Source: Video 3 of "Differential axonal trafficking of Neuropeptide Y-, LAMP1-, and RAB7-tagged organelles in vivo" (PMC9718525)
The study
The authors use dual-colour two-photon microscopy through a chronic cranial window to follow tagged organelles in thalamocortical axons of adult mice. The animals are anaesthetised with isoflurane and the axons are imaged in the upper cortex. Viruses injected into the thalamus deliver the markers.

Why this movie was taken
It belongs to the part asking whether axonal activity relates to organelle movement. Wild-type mice co-express axon-targeted GCaMP6s (green, brighter when calcium rises) and a signalling-dead Neuropeptide Y fused to mScarlet (NPYsd-mScarlet, magenta), which labels dense core vesicles. The signalling-dead form is used so that released NPY does not affect local circuits. Activity is spontaneous; no stimulus is given. Single two-colour panel. The clock printed in the frames runs from 0 to about 220 s. Scale bar 10 µm. For their two-marker comparisons the authors analysed only moving puncta, to exclude released fluorophore, organelles from other axons and autofluorescent background.

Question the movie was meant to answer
How does axonal calcium vary over time, and does the movement of NPY-tagged organelles in the same axons relate to it?

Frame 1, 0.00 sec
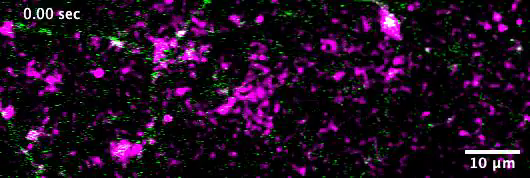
Thalamocortical axons carry spikes from thalamus to upper cortex, and the same thin processes serve as transport lines. Dense core vesicles are loaded with neuropeptide at the cell body, then kinesin and dynein carry them along axonal microtubules, in other neurons typically at about a micrometre per second, with pauses, often at boutons. Spikes open voltage-gated calcium channels; the calcium can trigger vesicle fusion. In cultured sensory neurons, depolarization slows outbound vesicles and makes them pause more [PMC2838897]. The movie asks whether spontaneous calcium rises accompany changes in vesicle movement here, under isoflurane, which itself dampens firing.

At the start most axons appear to be at low calcium: GCaMP6s barely outlines a few faint, broken processes. A structure at the upper edge, where a thin process enters, is brighter and also holds NPYsd-mScarlet. At about 4 by 6 µm it is too large for a typical single bouton, and may be a cluster of boutons or vesicles, or a non-axonal body crossed by an axon. One frame cannot separate active calcium entry from more indicator in a larger volume. NPYsd-mScarlet is abundant as small puncta, many lying outside any visible axon, perhaps in axons too dim to see. The other micrometres-wide clumps and the central meshwork are also too large for single vesicles; they may be vesicle clusters, released fluorophore taken up by other cells, or autofluorescence. Only movement will identify the transported carriers.

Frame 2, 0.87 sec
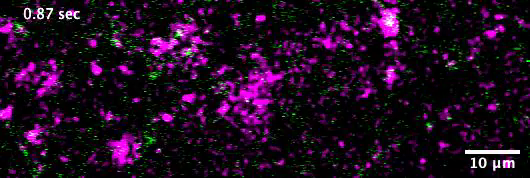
The axons stay at low calcium, with no sign of a propagating spike response: GCaMP6s still outlines only faint fragments. A single spike can produce a small GCaMP6s signal, so weak firing could be lost in this noise. The upper-edge clump keeps its GCaMP6s signal, but the thin process entering it is no longer clear. With no wider change, slight focus drift or photon noise is more likely than calcium clearance.

The large NPYsd-mScarlet clumps and the central meshwork hold their positions while their fine outlines change, so they are not being carried as units. Several compact puncta also persist near their earlier positions, with small, uneven offsets that pulsation of the living brain could produce. A dense core vesicle travelling at about a micrometre per second would shift by roughly that much here, too little to tell from tissue motion among so many similar puncta. No carrier can yet be called moving, and calcium and transport cannot yet be related.

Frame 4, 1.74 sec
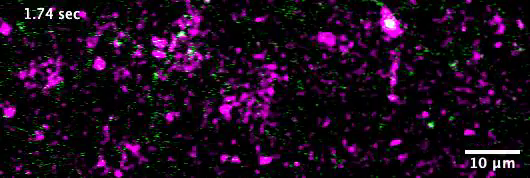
The axons still show no shared calcium rise. GCaMP6s is stronger in the upper-edge clump, and the thin process entering it is visible again, but NPYsd-mScarlet there has also become sharper and more compact. Calcium entry would brighten only GCaMP6s, so a small shift of the living tissue through the focal plane explains both better. It also supports focus, not calcium clearance, as the reason the process faded earlier.

Below the clump, NPYsd-mScarlet now forms a broken line several micrometres long, ending in a compact punctum. This is probably a stretch of the same axon holding several dense core vesicles, although GCaMP6s does not outline it. Transport did not clearly build this line: in the same interval the lower-left clump breaks up, the central meshwork is rearranged, and separate puncta near the left edge are displaced by up to about a micrometre. No individual carrier can be followed yet.

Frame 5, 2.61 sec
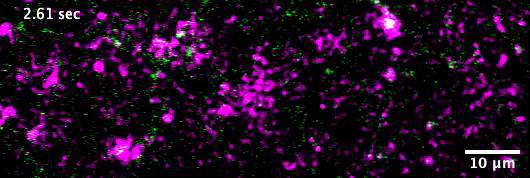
The axons remain at low calcium, and the NPYsd-mScarlet changes are too fast and scattered to be organised transport. In the lower left the NPYsd-mScarlet clump is back as a mass several micrometres across, so its earlier "break-up" was probably not real dispersal; vesicles at about a micrometre per second could not regather that much cargo in 0.87 s. The tissue more likely moved through the focal plane. The line below the upper-edge clump has meanwhile disappeared, leaving a compact punctum partway along its course. The line's former end punctum would have had to travel over 4 µm to reach it, so this is probably a different vesicle group, or part of the line still in focus.

Near the lower-left clump, a faint GCaMP6s trail, probably one axon, keeps its course without clearly brightening. A compact NPYsd-mScarlet punctum beside it shifts by only a few tenths of a micrometre, consistent with a stationary organelle and slight tissue motion. No calcium event is yet available to compare with transport.

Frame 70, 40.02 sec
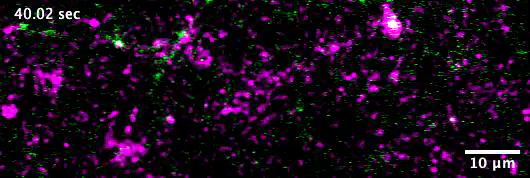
The axons are still near resting calcium after 37 s, and most NPYsd-mScarlet that can be recognised again has stayed put. The upper-edge clump keeps both markers, with no sustained GCaMP6s rise. A GCaMP6s-positive spot at the upper left is sharper, but faint signal was already there and its brightness fluctuates from second to second, so this could be a brief local calcium rise or just focus.

The compact punctum near the lower-left clump lies within about half a micrometre of its earlier position; a carrier running steadily at 1 µm/s would have gone some 37 µm. It is probably a docked or paused dense core vesicle, or a small group, though autofluorescence is possible. The punctum below the upper-edge clump also remains, favouring a stationary group. The large clumps persist too, while the central meshwork looks looser, a change no larger than its usual flicker. Another bright punctum toward the upper left held still for about 11 s and then vanished within 2 s; it may have set off along an axon or left the focal plane, because no run could be followed from it. With calcium flat, there is nothing yet to relate to transport.

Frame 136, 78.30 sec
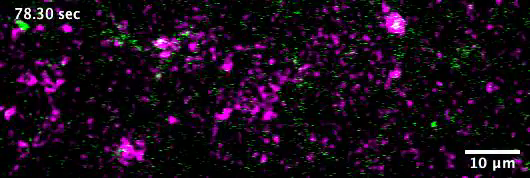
A dense core vesicle carrier is running along an axon that shows almost no calcium signal. Since about 57 s one bright NPYsd-mScarlet punctum has moved steadily from the lower right toward the left, passing below the central meshwork, and has covered some 36 µm by now. Only motor-driven transport would carry a single punctum so far along one smooth course while its neighbours stay in place. It slowed to about 0.4 µm/s between 60 and 66 s, then sped up to about 2.4 µm/s. The slow stretch may mark a bouton or an obstacle on the microtubule track. GCaMP6s hardly outlines the path, so the axon is probably at resting calcium, and rapid transport here does not need a calcium rise.

Elsewhere the axons show no shared rise. The GCaMP6s spot toward the lower right flickers between frames, but its average has been steady since the start, so it is more likely a bouton with resting indicator than new calcium entry. Most NPYsd-mScarlet remains anchored: the punctum beside the lower-left clump keeps its place, and the one above the central meshwork was already visible at intervals before 40 s, so focus, and not arrival, explains its return.

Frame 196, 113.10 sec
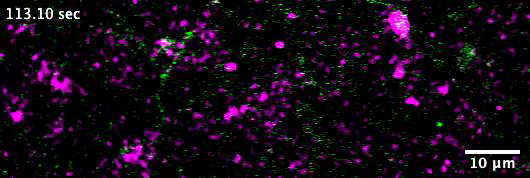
The axons still show no calcium rise that can be trusted, but vesicles keep moving. The carrier seen earlier ran on leftward for about another 10 µm until roughly 84 s, then crept less than 2 µm over the next 5 s and was lost after about 92 s. It had gone some 46 µm at an average near 1.7 µm/s before pausing, along an axon still almost without GCaMP6s signal. A second NPYsd-mScarlet punctum, above and right of the central meshwork and outside any visible axon, has run about 5 µm in the last few seconds at roughly 1.2 µm/s.

A thin axon with a bright swelling, positive for both markers, flashed up at the right edge about a second before this frame and vanished within 0.87 s. It flashed in the same way near 86 and 92 s, at multiples of about 2.6 s, and NPYsd-mScarlet changed with it; GCaMP6s normally decays more slowly after strong activity, so breathing probably moves this axon through the focal plane.

Two NPYsd-mScarlet groups below the upper-edge clump are clearer than at 78 s, but no run into them was seen and slow tissue drift could reveal them. The punctum beside the lower-left clump has faded gradually over tens of seconds, which favours drift over sudden departure.

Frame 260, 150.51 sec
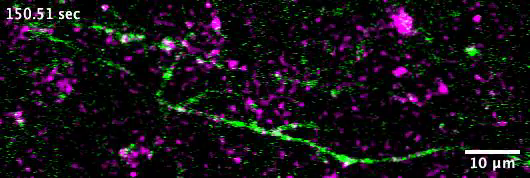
One axon has undergone a strong calcium rise. GCaMP6s in a swelling at its bend, probably a bouton, climbed from near background at about 120 s to very bright by 123.5 s. The main shaft and a side branch followed unevenly, reaching full strength by about 142 s, and the upper-left stretch brightened last, from about 135 s. Bright signal now runs along some 55 µm of shaft and in the side branch. Spikes invading the whole arbor would explain signal in every branch, and the lack of decay over the following seconds suggests repeated firing or slow calcium clearance; damage to the axon is also possible.

Focus alone does not explain this. The carrier that ran between 57 and 90 s followed this axon's course, so the axon lay close enough to focus to show its cargo while GCaMP6s was almost absent. The tissue does drift slowly, and breathing still flashes the right-hand axon in and out within a second, but earlier moments with the same NPYsd-mScarlet landscape lacked the branched axon.

NPYsd-mScarlet signal rises with GCaMP6s along much of the axon, as bleed-through would produce, so this overlap is weak evidence for vesicles. No carrier could be followed along the axon during the rise, so its effect on transport is unknown.

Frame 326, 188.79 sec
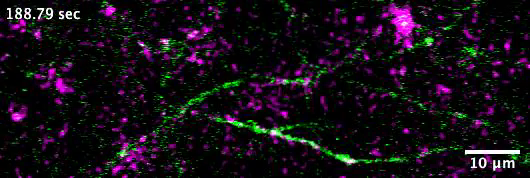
Calcium signal has spread to further axons. The branched axon remains bright through its side branch and bend swelling, 38 s on. A single burst should have decayed within seconds, so firing probably continues or calcium clearance has failed. Between about 161 and 172 s a second axon appeared, arching above it over tens of micrometres, and a third that crosses the arch brightened from about 165 s. Earlier moments with a similar NPYsd-mScarlet landscape lacked the arch, which favours a calcium rise over focus, although no carrier had marked its course beforehand as in the branched axon. The staggered onsets suggest separate axons becoming active one after another, and not one shared event.

Tissue motion still overlies this. The branched axon's middle vanished and returned within about two seconds just before this frame, too fast for calcium, and its upper-left stretch has dimmed while the rest stays bright, as a shift in depth would cause.

NPYsd-mScarlet at the branch point appears only with the GCaMP6s signal and in the same proportion as on the plain shaft, so bleed-through can explain it; the bend swelling shows slightly more and may hold some vesicles. No carrier run could be followed along the branched axon since its rise, so calcium and transport remain unlinked.

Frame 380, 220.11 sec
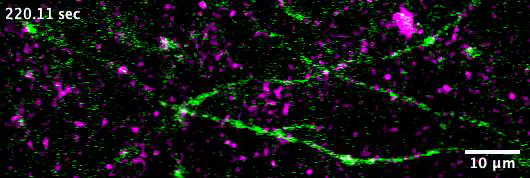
Dense core vesicles are travelling inside an axon that is still at high GCaMP6s signal. One NPYsd-mScarlet carrier entered the upper-left stretch of the branched axon at about 200 s and moved toward the arching axon, at about 1.2 µm/s until 212 s and then at roughly 0.6 µm/s, covering some 18 µm by now. Another had run along the stretch ahead of it between about 193 and 202 s, some 12 µm at around 1.4 µm/s, reaching the meeting point with the arch. Both went the opposite way to the carrier seen before the calcium rise. If the side branch points away from the cell body, as branches often do, these two are probably outbound and the earlier one was returning. Transport therefore continues during sustained high calcium, but three runs in two directions cannot show whether calcium changed its speed or frequency.

The axons dimmed together at about 190–197 s and recovered by 205 s, along with a stationary spot positive for both markers, so depth change is more likely than shared calcium clearance. The upper-left stretch and the right-hand swelling flashed in step twice, 2.6 s apart, each time fading within 0.87 s; breathing fits this better than calcium.

The arching axon meets the branched one, but a faint trail continuing beyond suggests two crossing axons.

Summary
Thalamocortical axons carry spikes and transport dense core vesicles along the same microtubule-filled processes. Spikes admit calcium, which brightens GCaMP6s and can, in other neurons, alter vesicle transport or release.

From 0 to about 120 s, the axons gave only faint, broken GCaMP6s signal. A branched axon then brightened, first at a bend swelling within about 3 s, and along its shaft and side branch by about 142 s. An arching axon followed between 161 and 172 s, and a third crossing it from about 165 s. All were still bright at 220 s. The tissue drifted sideways by about 2.4 µm over the movie, which explains the apparent spread of the upper-edge clump in the kymograph, and it also drifted in depth; breathing flashed some axons in and out within 0.87 s.

The larger NPYsd-mScarlet groups stayed in place relative to the tissue. Single carriers did move: one ran some 46 µm along the branched axon's course between 57 and 84 s, and two more ran the opposite way between 193 and 220 s.

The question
Axonal calcium was low for two minutes, then rose in several axons one after another and stayed high for 50–100 s. For the branched axon, focus is an insufficient explanation: a vesicle was seen travelling along its course while GCaMP6s was almost absent, and earlier moments with the same NPYsd-mScarlet landscape lacked it. Repeated firing is probable; poor calcium clearance or injury is possible.

Vesicle movement occurred in both states. Before the rise, one carrier averaged 1.7 µm/s, with a slow stretch near 0.4 µm/s and a fast stretch near 2.3 µm/s. During high calcium, two carriers moved at about 1.2–1.4 µm/s, one later slowing to 0.6 µm/s. High calcium was thus neither needed for transport nor enough to stop it. Three runs, split by direction, cannot tell whether calcium changes speed, pausing or frequency, and none was followed through the onset itself.

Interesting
1. The first carrier slowed over the last few micrometres before the bend swelling, then left it fast. The same swelling later showed the earliest calcium rise. A bouton may slow passing vesicles even at rest. Confidence is high for the slowing, low for its cause, from one run. Test: label boutons and compare many passages at low and high calcium.

2. NPYsd-mScarlet at the branch point appears only once GCaMP6s rises, in the same proportion as on the plain shaft, so it is better read as bleed-through than as captured vesicles; the bend shows slightly more. Confidence is moderate. Test: image GCaMP6s alone in the NPY channel.

3. The upper-edge clump's GCaMP6s core dropped out for single frames even in the first 40 s and weakened from about 90 s, while its NPYsd-mScarlet persisted. An axon probably crosses a separate NPYsd-mScarlet-rich structure at a slightly different depth. Confidence is moderate for depth, low for identity. Test: z-stacks and later staining for cell markers.

4. Several axons rose in turn and did not recover. This could be prolonged firing, or calcium loading from light exposure. Confidence is low for either. Test: repeat at lower laser power, with a calcium-independent axon label and with spikes blocked.

